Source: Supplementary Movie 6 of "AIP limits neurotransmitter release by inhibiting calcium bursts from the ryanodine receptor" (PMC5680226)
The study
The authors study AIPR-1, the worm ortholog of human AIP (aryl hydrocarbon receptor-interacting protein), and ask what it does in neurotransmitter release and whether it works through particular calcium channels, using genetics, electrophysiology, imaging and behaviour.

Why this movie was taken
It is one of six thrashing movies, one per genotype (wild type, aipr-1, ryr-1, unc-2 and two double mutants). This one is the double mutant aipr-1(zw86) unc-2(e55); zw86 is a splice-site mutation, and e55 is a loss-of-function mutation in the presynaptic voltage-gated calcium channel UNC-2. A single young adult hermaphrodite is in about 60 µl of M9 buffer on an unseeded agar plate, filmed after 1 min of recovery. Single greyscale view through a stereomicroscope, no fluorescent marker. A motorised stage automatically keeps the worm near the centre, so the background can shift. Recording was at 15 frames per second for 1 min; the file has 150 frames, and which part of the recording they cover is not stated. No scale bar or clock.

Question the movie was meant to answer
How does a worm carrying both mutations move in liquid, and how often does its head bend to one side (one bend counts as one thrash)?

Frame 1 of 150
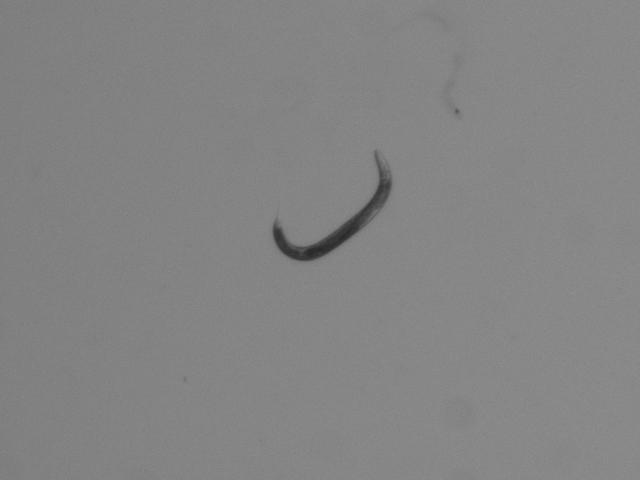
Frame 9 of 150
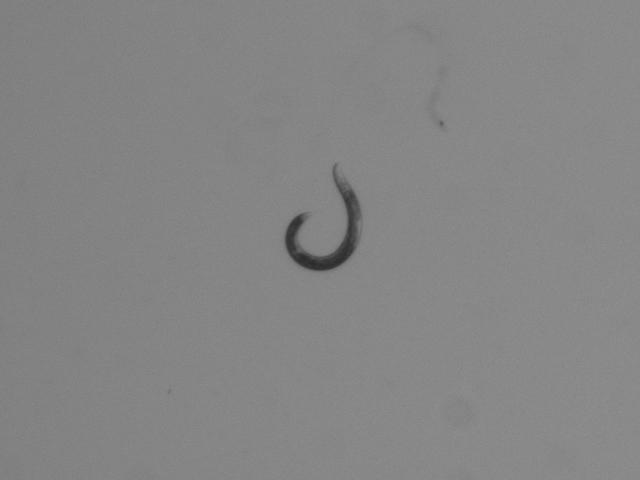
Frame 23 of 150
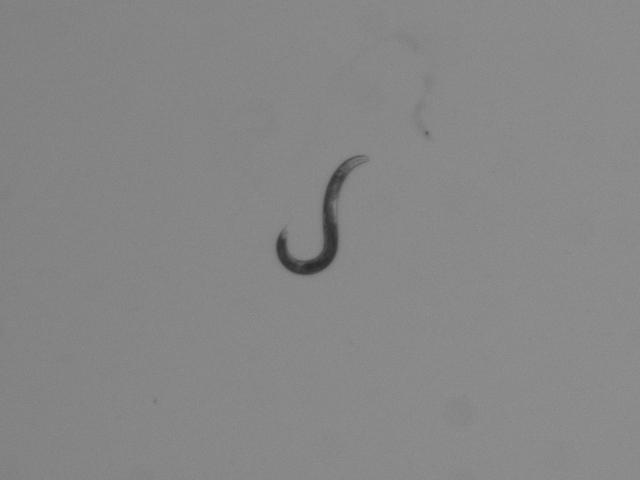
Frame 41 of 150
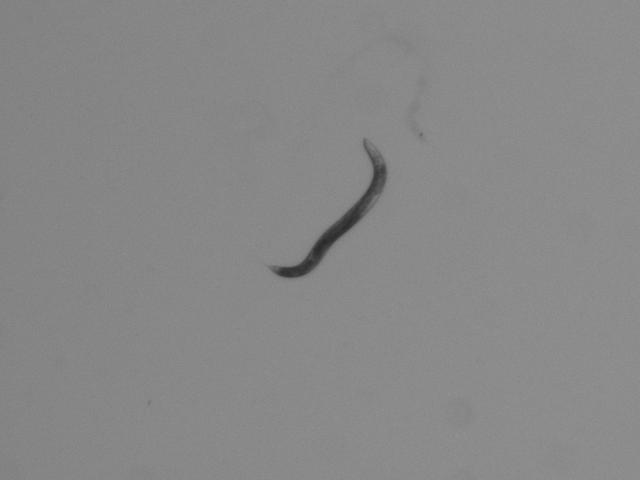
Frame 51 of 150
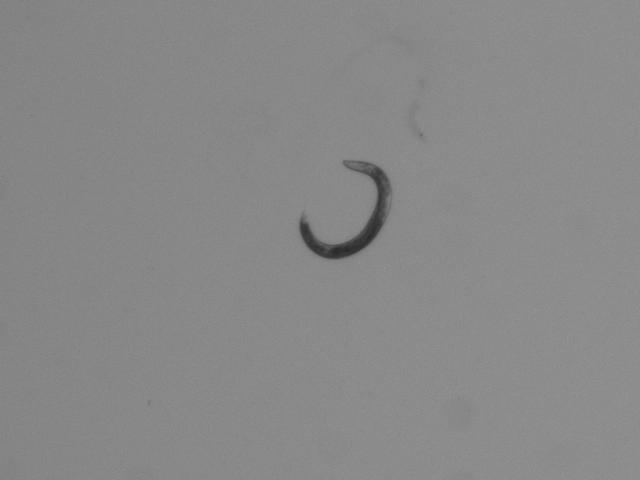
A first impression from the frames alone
Double mutant swims at about the wild-type rate despite loss of UNC-2, without pausing. Frames: the head alternates sides throughout with no pause, making 20 full cycles in about 146 frames (about 2.1 per second if the file keeps 15 frames per second). Per the notes, the companion unc-2 animal makes one slow reversal, wild type makes 2.1 per second and aipr-1 alone about 3.8. Inference: unc-2 costs roughly the same rate with or without AIPR-1, so the two mutations look nearly additive. They would then act on parallel calcium routes rather than AIPR-1 acting through UNC-2. By contrast, aipr-1 ryr-1 (about 0.8) stays close to ryr-1 (about 0.6), which suggests AIPR-1 works through the ryanodine receptor. The rates come from one worm per genotype, and behaviour cannot locate the defect.

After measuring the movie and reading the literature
Double mutant's head thrashes while tail stays bent
In ten seconds of film, one worm carrying both mutations flicked its head as often as the one normal worm filmed, but its tail end stayed curled to one side, and the paper's counts of 12 or 13 worms per strain show that such worms on average thrash much less than normal.

Worms need calcium at nerve endings to release transmitter. UNC-2 admits it from outside and the ryanodine receptor RYR-1 releases it from stores. The first reader saw a worm mutant for aipr-1 and unc-2 beating its head at about the wild-type rate and inferred parallel routes.

What speaks against the headline comes first. The paper counted 12 or 13 worms per genotype, and the double thrashes significantly less than wild type, about 157 against 262 per minute as read from the bars. The movie has one double mutant for about ten seconds, which extrapolates to 240. Either the worm or this stretch of its recording is fast, about 1.4 standard deviations above the mean. Four other movies lie within 20% of their means; unc-2, with one bend, is too slow to judge.

The count itself is right: 20 bends to each side in 150 frames, 7.32 frames per cycle against 7.25 in the wild-type movie, with no pause. The other genotypes' rates agree with the reader's.

The posture is not wild type. The tail end is bent to the same side in 150 of 150 frames, with a mean of 0.98 radians over the posterior zones against 0.02 in wild type, and the raw frames show it. I first took this as a wave that fails to reach the tail. Re-testing did not support that: the tail's swing relative to the head is 0.46 against 0.54 in wild type, and the head-tail correlation varies from 0.05 to 0.74 between parts of the movie. The wave rides on a fixed bend. Nor is the bend clearly special to the double, since the unc-2 worm's tail is one-sided in 81% of frames.

The genetic reading survives in weaker form and is the authors' own: ryr-1, but not unc-2, suppresses aipr-1, so at least part of AIPR-1's function does not need UNC-2. A referee objected to 'parallel pathway' because the alleles might not be null. Additivity fits thrashing (182 predicted, 157 observed), not evoked current, and mini frequency lies between. Later work places the ryanodine receptor with CaV1, in parallel with UNC-2. The movie tests none of this mechanism.

What remains is small: one worm with a hooked tail that head counting does not record. It may be leftover unc-2 posture, chance, injury or contact with agar. Whole-body kymographs of the authors' one-minute recordings of the unc-2 and double-mutant worms would settle whether it belongs to the genotype.

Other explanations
1) The genotype swims at wild-type rate: against, Fig. 4c; under 5%. 2) AIPR-1 acts entirely through UNC-2: against, aipr-1 still raises release and thrashing in unc-2; for, alleles may not be null (referee); about 5%. 3) aipr-1 is a general stimulant: against, no significant rise in ryr-1. 4) The tail bend is a residue of the unc-2 phenotype: for, unc-2's tail is one-sided in 81% of frames with deep bends; against, that worm is almost still, so a slow wave would look the same; about 40%. 5) Chance posture, turning, injury or contact with agar: about 40%. 6) A specific effect of the double: about 15%. 7) Segmentation artefact in the bend: raw frames show it; under 5%.

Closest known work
Nearest: PMC5680226 (source, passages and Fig. 4 opened): same genotypes, assay and conclusion; new here only that the movie's worm is faster than its genotype mean and holds its tail bent. PMC10023163 (passages opened): CaV1-RyR acts in parallel with CaV2/UNC-2; no AIPR-1 in the passages returned. PMC5780044 (passages opened): head oscillation that fails to propagate after premotor interneuron ablation, and weaker A-motor-neuron rhythm in unc-2(e55); differs, since here waves partly reach the tail. PMC5780042 (passages opened): head and tail rhythms separable optogenetically; no fixed tail bend in the passages read. PMC4811018 (passages opened): RNAi modifiers of unc-2 thrashing, no match for aipr-1. PMC7986531 (passages opened): loss of GABA transmission lowers swimming frequency; other genotypes.

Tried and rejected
Rejected after re-testing: my first reading that the wave dies before the tail. The tail-to-head swing (0.46) is near wt (0.54), and the fall from 0.62 to 0.21 in a check matches wt (0.62 to 0.24); the low correlation depends on window and part of movie, and is not specific (ryr-1 also low). aipr-1 correlations peak at lags of whole cycles, so lags there are not interpreted. Fixed-threshold segmentation failed on the aipr-1 movie, replaced by local background. Head-tail swaps corrected by the paler head; this contrast is weak in ryr-1, so its regional values are unreliable. Ventral or dorsal side of the bend could not be told.

